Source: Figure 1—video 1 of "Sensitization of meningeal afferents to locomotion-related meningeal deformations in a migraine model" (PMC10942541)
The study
The authors use two-photon calcium imaging through a closed cranial window in awake, head-fixed mice on a running wheel. They ask how trigeminal sensory fibres (afferents) that innervate the meninges behave in a migraine model, in which a single cortical spreading depolarization (CSD, a self-propagating depolarization of neurons and glia in the cortex) is triggered.

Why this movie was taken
It is part of the basic description of the fibres around the time of CSD. Adult C57BL/6J mice received AAV-GCaMP6s in the left trigeminal ganglion, so afferents carry this calcium sensor (greyscale, brighter when calcium rises). The window lies over the posterior cortex; CSD is triggered by a brief pinprick of the frontal cortex, anterior to the window. Two examples from different mice are shown; a title card, 'Example CSD Wave 1', opens the file. A clock in seconds is printed top right; its zero point is not stated. Most experiments imaged a 60 µm deep volume about once per second, a few a single plane at 15.5 Hz; which applies here is not stated. Scale bars 50 µm.

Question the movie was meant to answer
Does calcium in meningeal afferents change around a CSD, and if so when and where in the field?

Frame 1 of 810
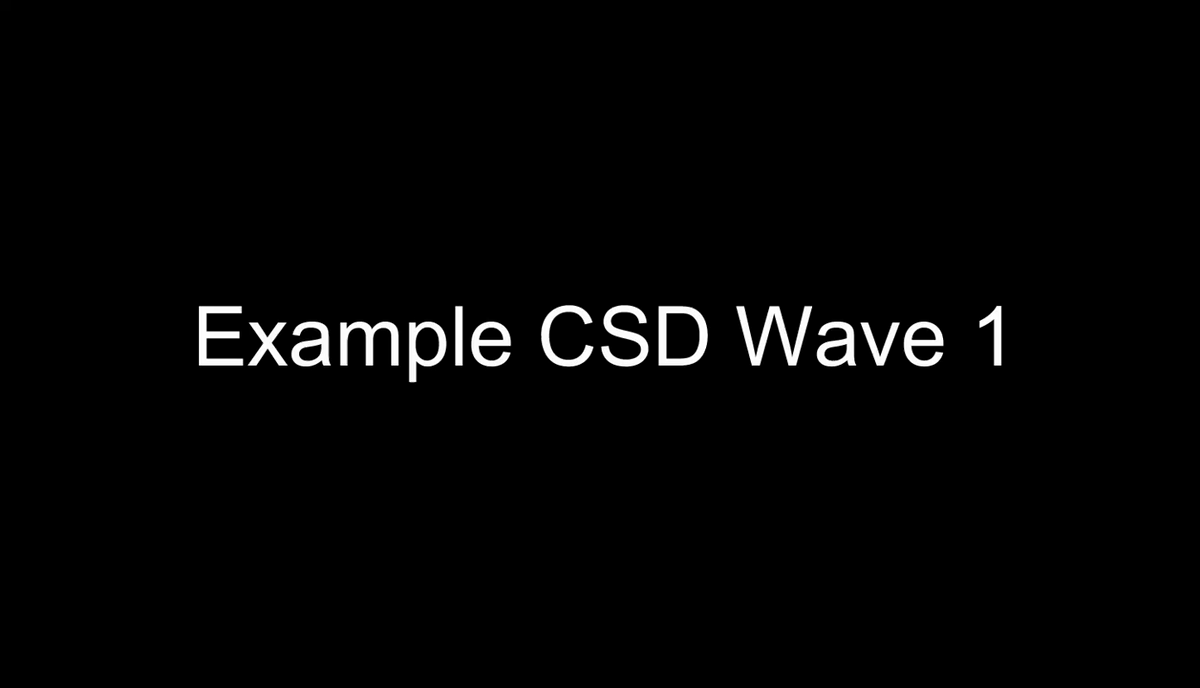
The system is the sensory innervation of the meninges, the membranes over the cortex. Trigeminal ganglion neurons send thin Aδ and C axons through the dura, where they branch along vessels and between them; their central branches carry signals to the brainstem, a pathway implicated in headache. Depolarization and action potentials open voltage-gated calcium channels, and some sensory transduction channels also pass calcium, so GCaMP6s brightness is a slow, indirect readout of fibre activity. In awake mice, such fibres are known from other work to respond to meningeal deformation during locomotion as well as to chemical stimuli.

The experiment sets off a CSD in frontal cortex and watches afferents over posterior cortex. In other studies CSD travels at a few millimetres per minute, releasing potassium, glutamate and ATP and changing vessel diameter and tissue volume. The afferents lie outside the cortex, so any response needs a link: diffusing mediators, mechanical deformation, or perhaps signals conducted along axon branches. Timing and spatial order may help separate these, though brain movement could also shift fibres in or out of focus.

The fibres' present state is unknown: only the 'Example CSD Wave 1' card is shown, so neither resting calcium nor the wave can be judged yet.

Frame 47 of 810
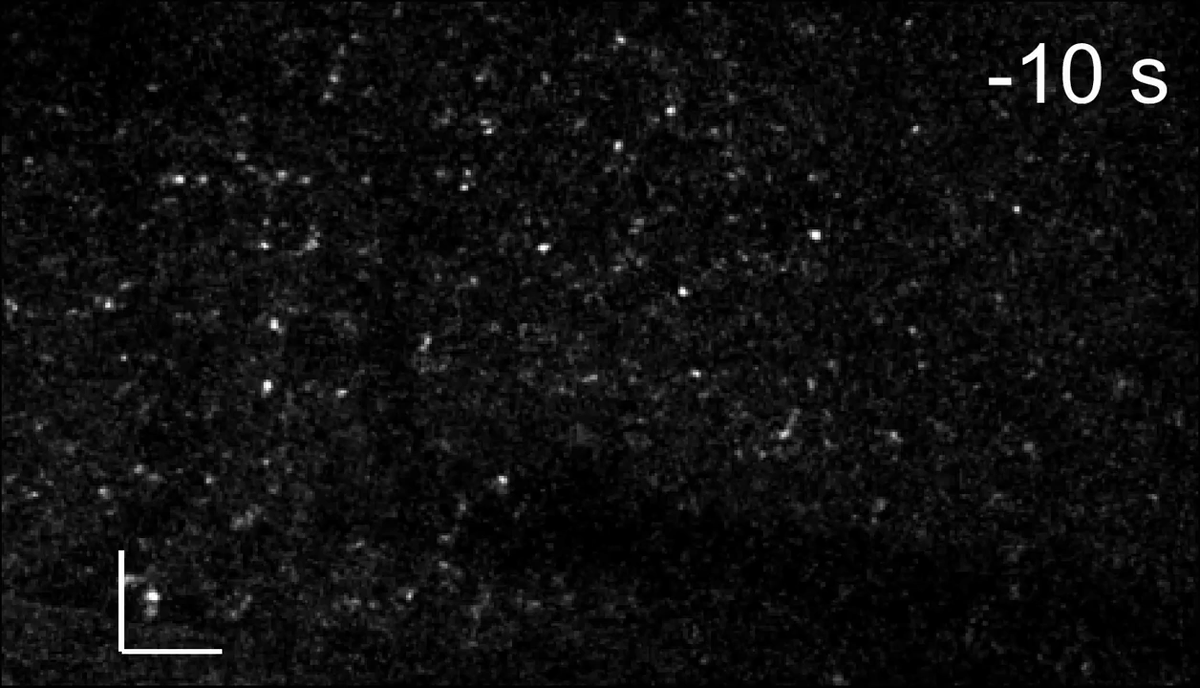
The afferents are probably close to rest ten seconds before the clock's zero, which may mark the wave's arrival but is undefined. GCaMP6s is dim at low calcium, so thin, quiet axons barely rise above the noise. They show only as scattered bright points, a few lined up in broken rows as expected of beaded sensory axons, whose varicosities hold more cytoplasm and sensor than the stretches between them. No long axon is lit along its length, and no front of raised calcium crosses the field.

One frame cannot separate a bead with high calcium from one with more sensor, or exclude ongoing firing; some points may be noise. The darker patch low in the field could be a vessel or tissue outside the imaged depth.

This is a useful reference: at the few millimetres per minute known for CSD, a wave would need roughly 10 s to cross this field, about 600 µm long, so a response following it should spread over seconds rather than appear everywhere at once.

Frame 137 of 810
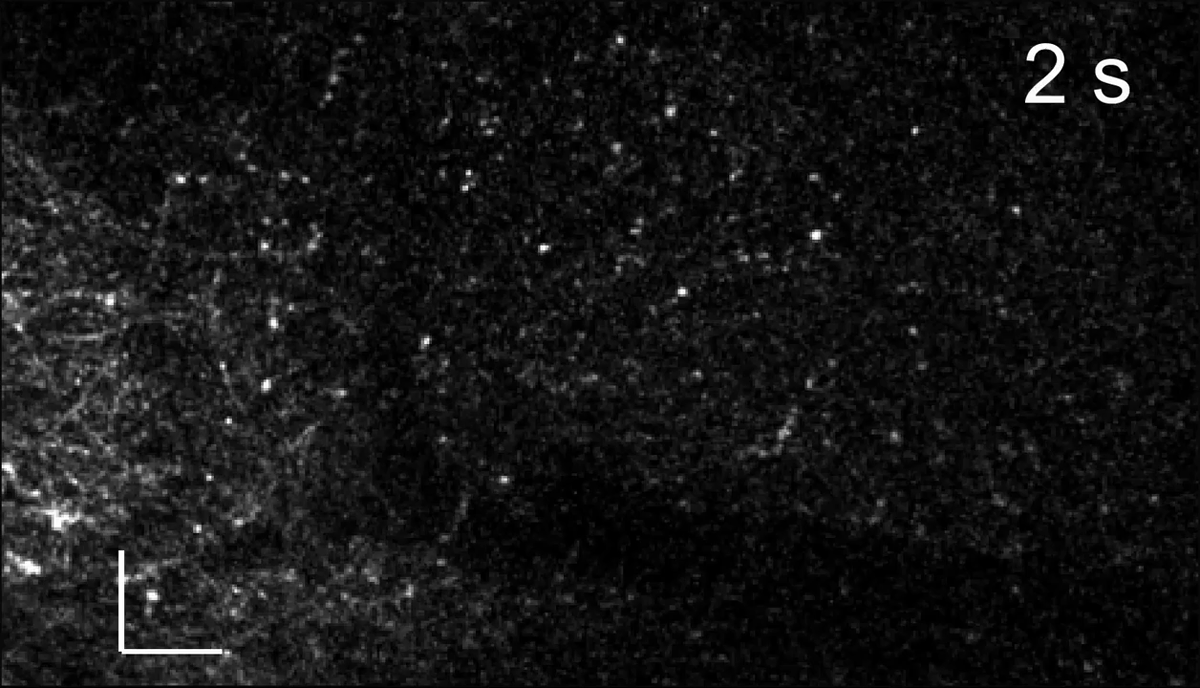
Afferents at one edge of the field, presumably the side facing the frontal pinprick, are now being recruited by a steep rise in calcium. They stayed near baseline until 0 s, when one short stretch brightened at that edge. By 2 s a mesh of thin, crossing fibres has lit up there, reaching roughly 100-150 µm inward and fading ahead, while more distant fibres are unchanged. This supports a zero set near the wave's arrival, and shows that many axons were present but too dim to see.

Advance at tens of micrometres per second fits CSD speed. Spikes would spread along connected branches within one frame, so the graded edge suggests each stretch is triggered locally, probably by potassium or other mediators released from depolarizing cortex, opening calcium channels. Deformation could contribute. Steady beads beside the newly lit fibres argue against a large focus shift. The CSD itself is not recorded here.

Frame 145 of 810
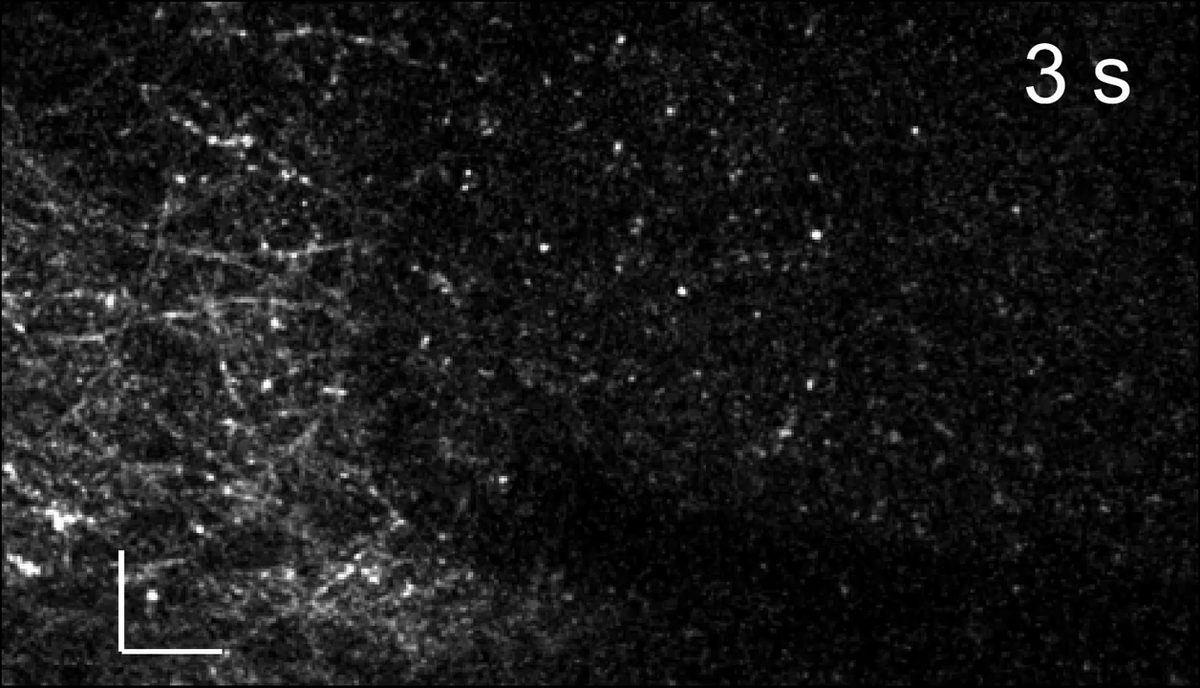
The calcium rise is still sweeping through the afferent plexus, recruiting new axon stretches away from the edge where it began. In about a second the lit zone has moved forward by very roughly 90 µm, or about 5 mm/min, which again fits CSD speed. Separate axons and their beads can now be traced, while fibres in the far half remain at baseline and their steady beads have not moved.

Several axons run along the direction of travel yet are lit only up to the front. This favours local triggering beneath each stretch, probably by potassium or other mediators, unless those fibres simply end or leave the imaged depth there. I put this too strongly earlier: a few spikes conducted ahead might raise calcium too little to detect.

The front is uneven, with a diffuse glow leading on one flank, perhaps from fine or out-of-focus axons. At the entry edge the rise has levelled off, so calcium entry and clearance there may already be near balance about two seconds after the rise began; no recovery is visible yet.

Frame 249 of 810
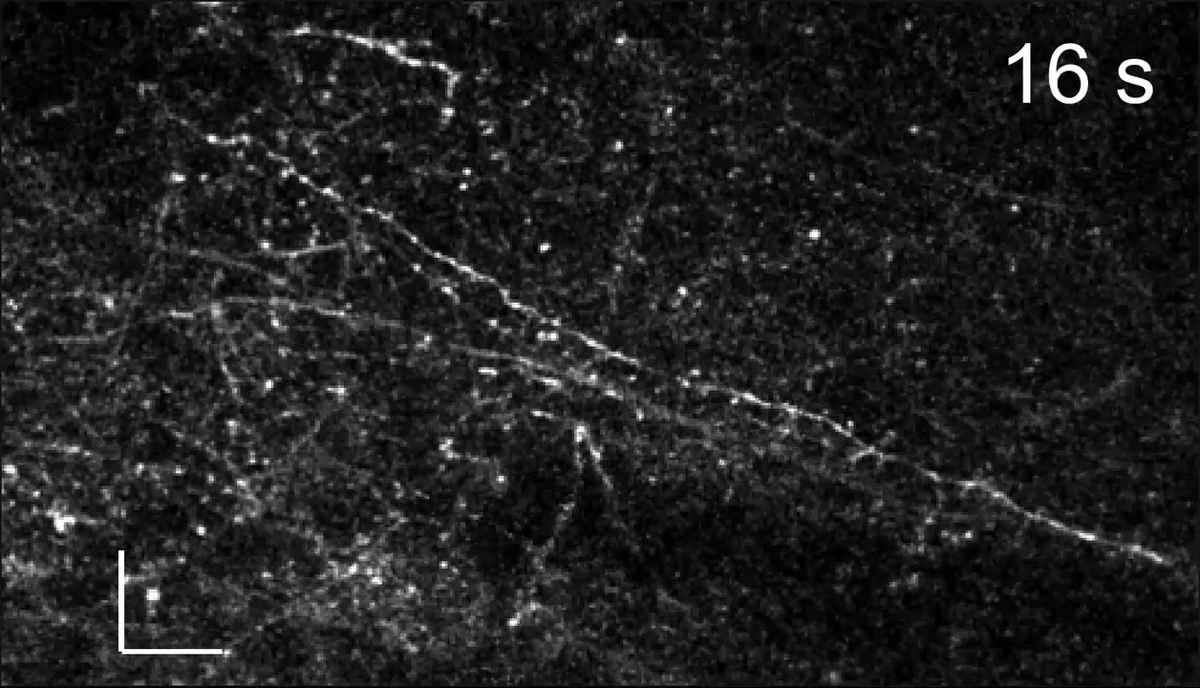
The calcium wave has crossed the whole afferent field, and the plexus is now in a sustained, uneven recovery. The front passed mid-field by 5 s and reached the far edge at about 7 s, at about 5 mm/min, still within the CSD range. One long beaded axon shows the order best: its near part was lit at 3 s, about half its visible length at 5 s and all of it by 8 s. Barring a break at a small gap, this weakens my alternative that fibres simply end at the front, and favours stretch-by-stretch triggering over conducted spikes.

From 8 to 16 s, the fine mesh at the entry edge and small side branches fade, while the long axon stays bright. GCaMP6s usually decays within a few seconds after brief activity, so calcium entry is probably continuing or clearance is slow there. Lingering mediators, continued firing or deformation could explain this; calcium alone cannot say. Fibres crossing the dark patch show that it contains tissue within the imaged depth.

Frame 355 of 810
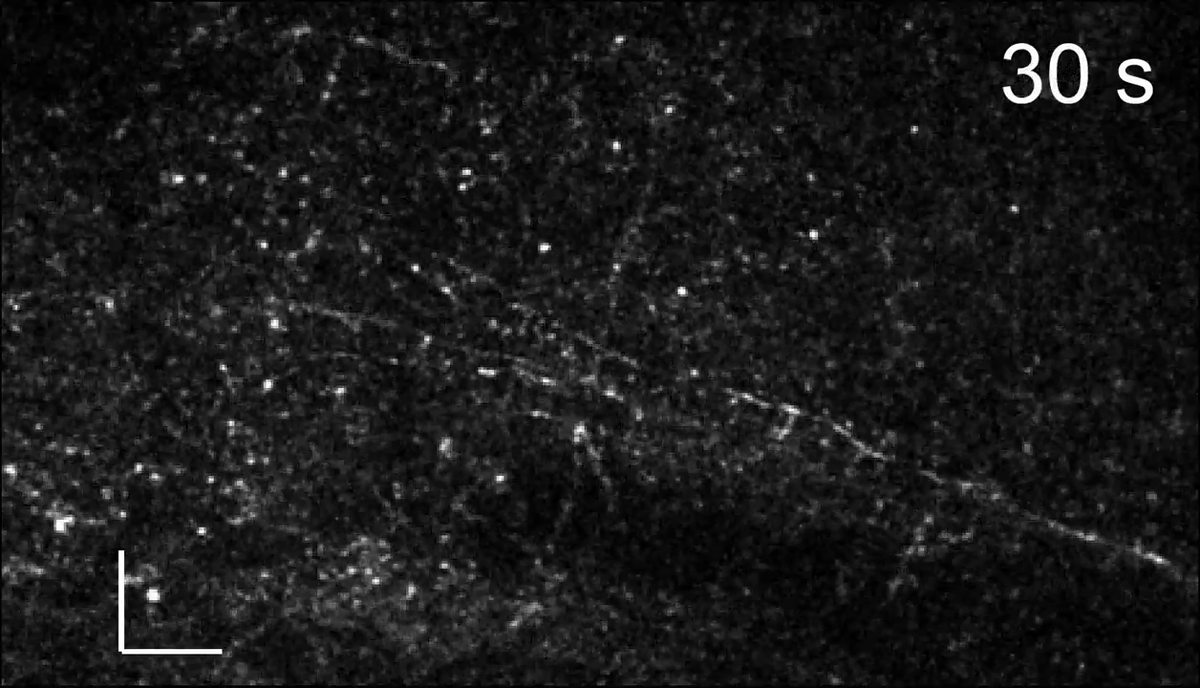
The afferents are returning toward baseline over tens of seconds, broadly in the order they were recruited. The long axon's stretch nearest the entry edge thins into separate beads from about 20 s and is mostly lost by 27-30 s, while its far stretch, recruited last, is dimmer but still continuous. Similar elevations, about 24 s in that near stretch, started in sequence would produce this, so local conditions along the axon probably set when calcium falls as well as when it rises. Calcium extrusion is presumably overtaking entry as extracellular potassium and other mediators clear, though continued firing cannot be excluded.

Position is not the whole story. A short axon near the entry edge stays bright to 27 s, then drops sharply by 30 s, and a small branch near the far end persists. Fibres may differ in excitability or calcium clearance. Steady beads hold their brightness, which argues against bleaching or a large focus shift, although a small one could contribute to the short axon's abrupt loss.

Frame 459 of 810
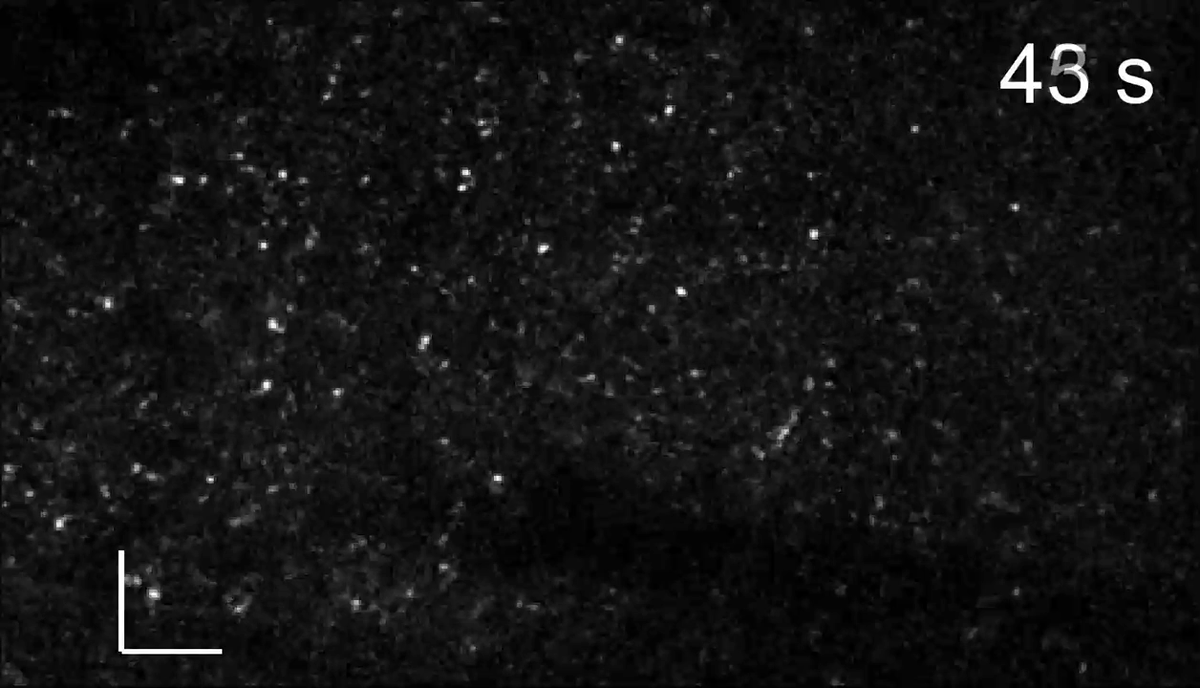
The calcium wave in the plexus has ended, and nearly all the axons it recruited are again too dim to trace. The far stretch of the long axon, last to light at about 7-8 s, was also among the last to fade: the middle stretch broke into faint beads at 33-35 s, while the far stretch held until about 35 s and was nearly gone by 37 s. Both ends of this axon therefore stayed visibly raised for about 24-28 s. That similarity supports a transient timed by local conditions, with extrusion winning once potassium and other mediators presumably clear.

The small branch near the far end goes with it by about 37 s, and the diffuse glow near the entry edge fades too, as expected if it came from fine axons. One short stretch in mid-field is still visible, but it was equally visible before the wave and has returned to that level by about 39 s, so it is a resting fibre, perhaps with more sensor. Most steady beads remain in place, arguing against focus loss. No second rise appears; in rats, some dural afferents begin prolonged firing only 10-20 minutes after CSD [PMC9065921], beyond this window.

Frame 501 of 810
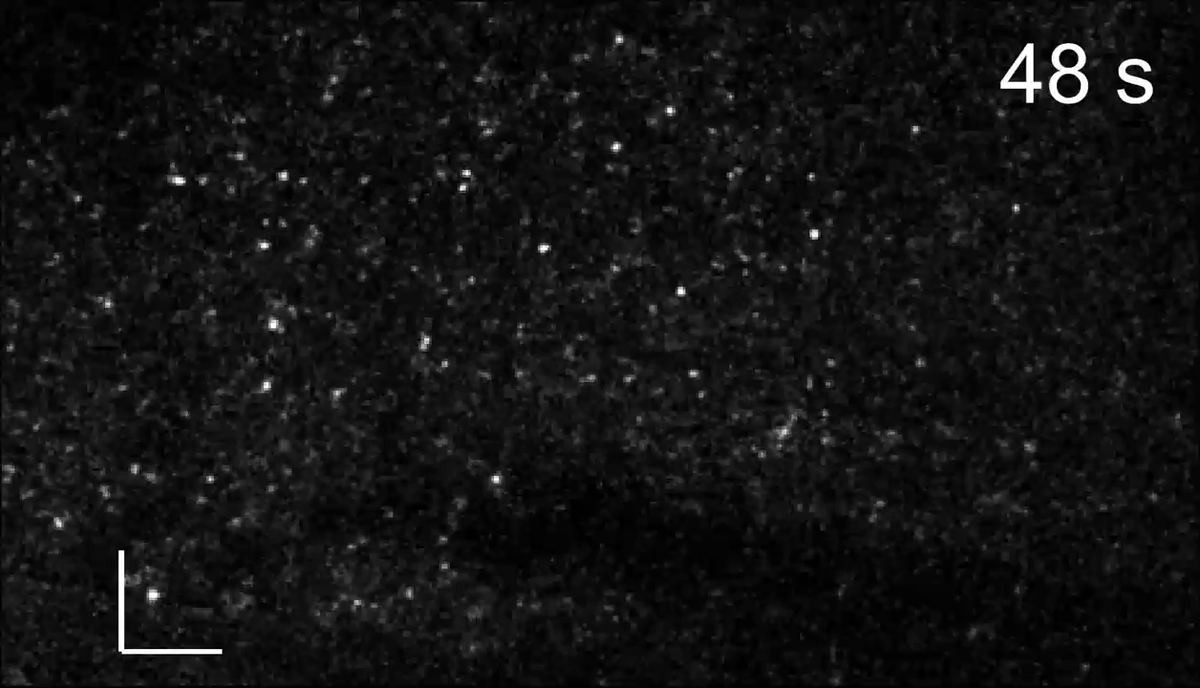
The plexus stays near its pre-wave state from 43 to 48 s: no axon relights, no second front enters, and most steady beads keep their place and brightness. The afferents' response to this CSD therefore looks like a single calcium transient in this window, though firing too sparse to lift GCaMP6s above the noise would be missed.

The short mid-field stretch that remains visible is not a lingering trace of the wave. It was there at the same brightness ten seconds before zero, more than doubled as the front passed at 5-6 s, and came back to its own resting level in a little over 30 s, somewhat later than the long axon's traceable signal lasted. A fibre seen at rest probably holds more sensor or has higher resting calcium, and abundant sensor could buffer calcium and slow its recovery. A faint, even glow stays slightly above its pre-wave level, but it also covers the dark patch, so it says little about the axons.

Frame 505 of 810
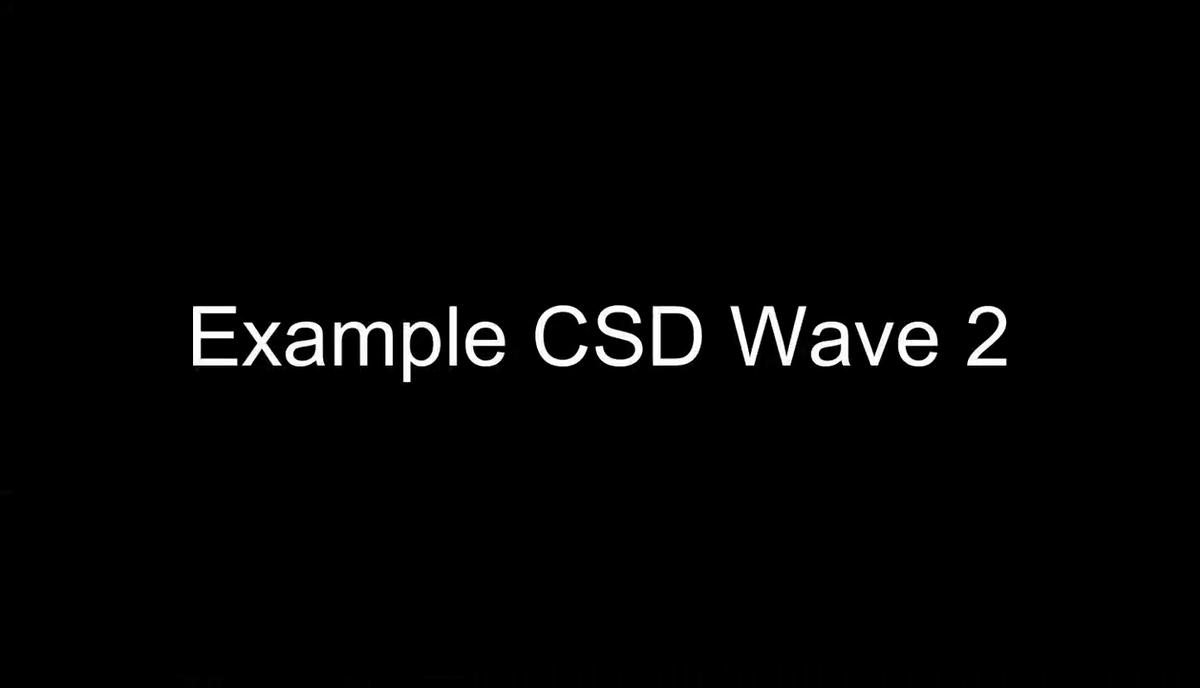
The afferents of the first mouse are last seen near baseline at 48 s. The card 'Example CSD Wave 2' now replaces them, so the loss of all signal is an edit and not a fall in calcium. Whether those fibres later resumed firing, as other studies report minutes after CSD, cannot be told from this movie.

The second mouse is an independent test of the local-triggering idea. If mediators or deformation from the passing CSD act beneath each stretch of axon, calcium should again rise in sequence across the plexus at a few millimetres per minute, and fall in roughly the same order. Whole branches lighting together, ahead of any front, would instead point to conducted spikes. Different fibre layout, depth or sensor level could alter brightness and duration without any difference in mechanism.

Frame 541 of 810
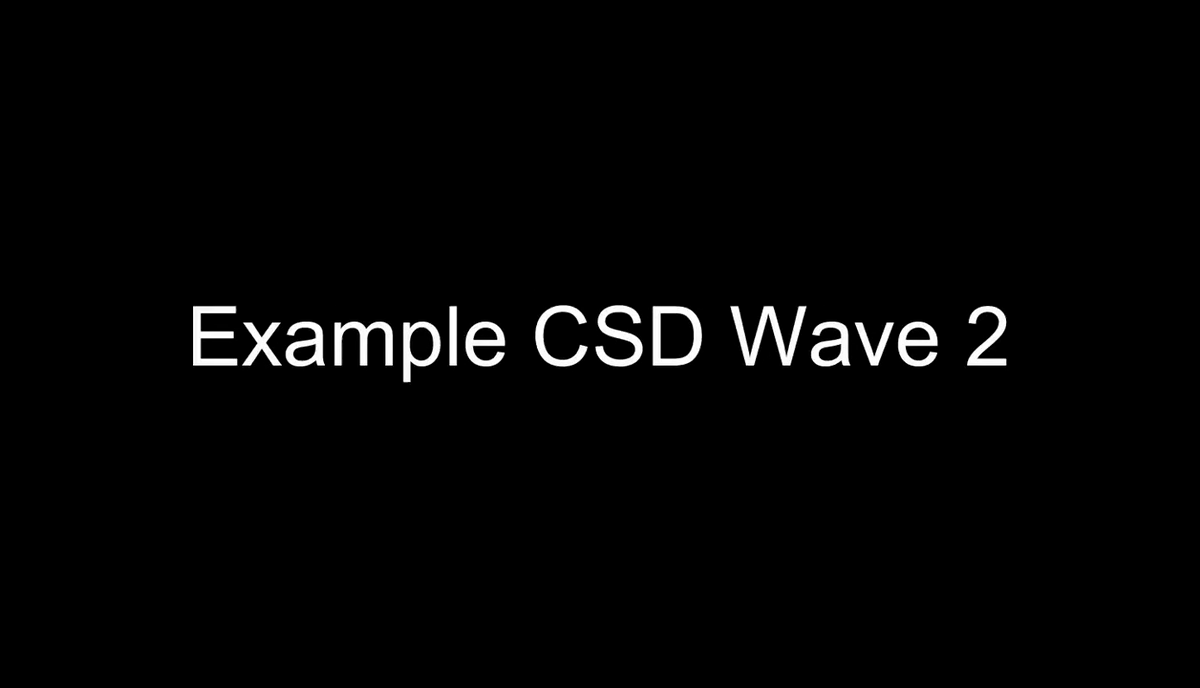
The second mouse's afferents are not yet in view: the 'Example CSD Wave 2' card is unchanged, so nothing can be said about their resting calcium or response, and the blank interval is an edit, not a quiet period in the fibres.

The test I set in the last note needs one limit. A rise in sequence across the plexus would support a local trigger, but would not identify it, because released potassium and other mediators, vessel changes and tissue deformation could all travel with the CSD. Nor would it exclude spikes conducted toward the ganglion at the same time, since a few might raise calcium too little to detect. Branches lighting together could also come from a focus shift, so steady beads before the wave will again be the needed reference.

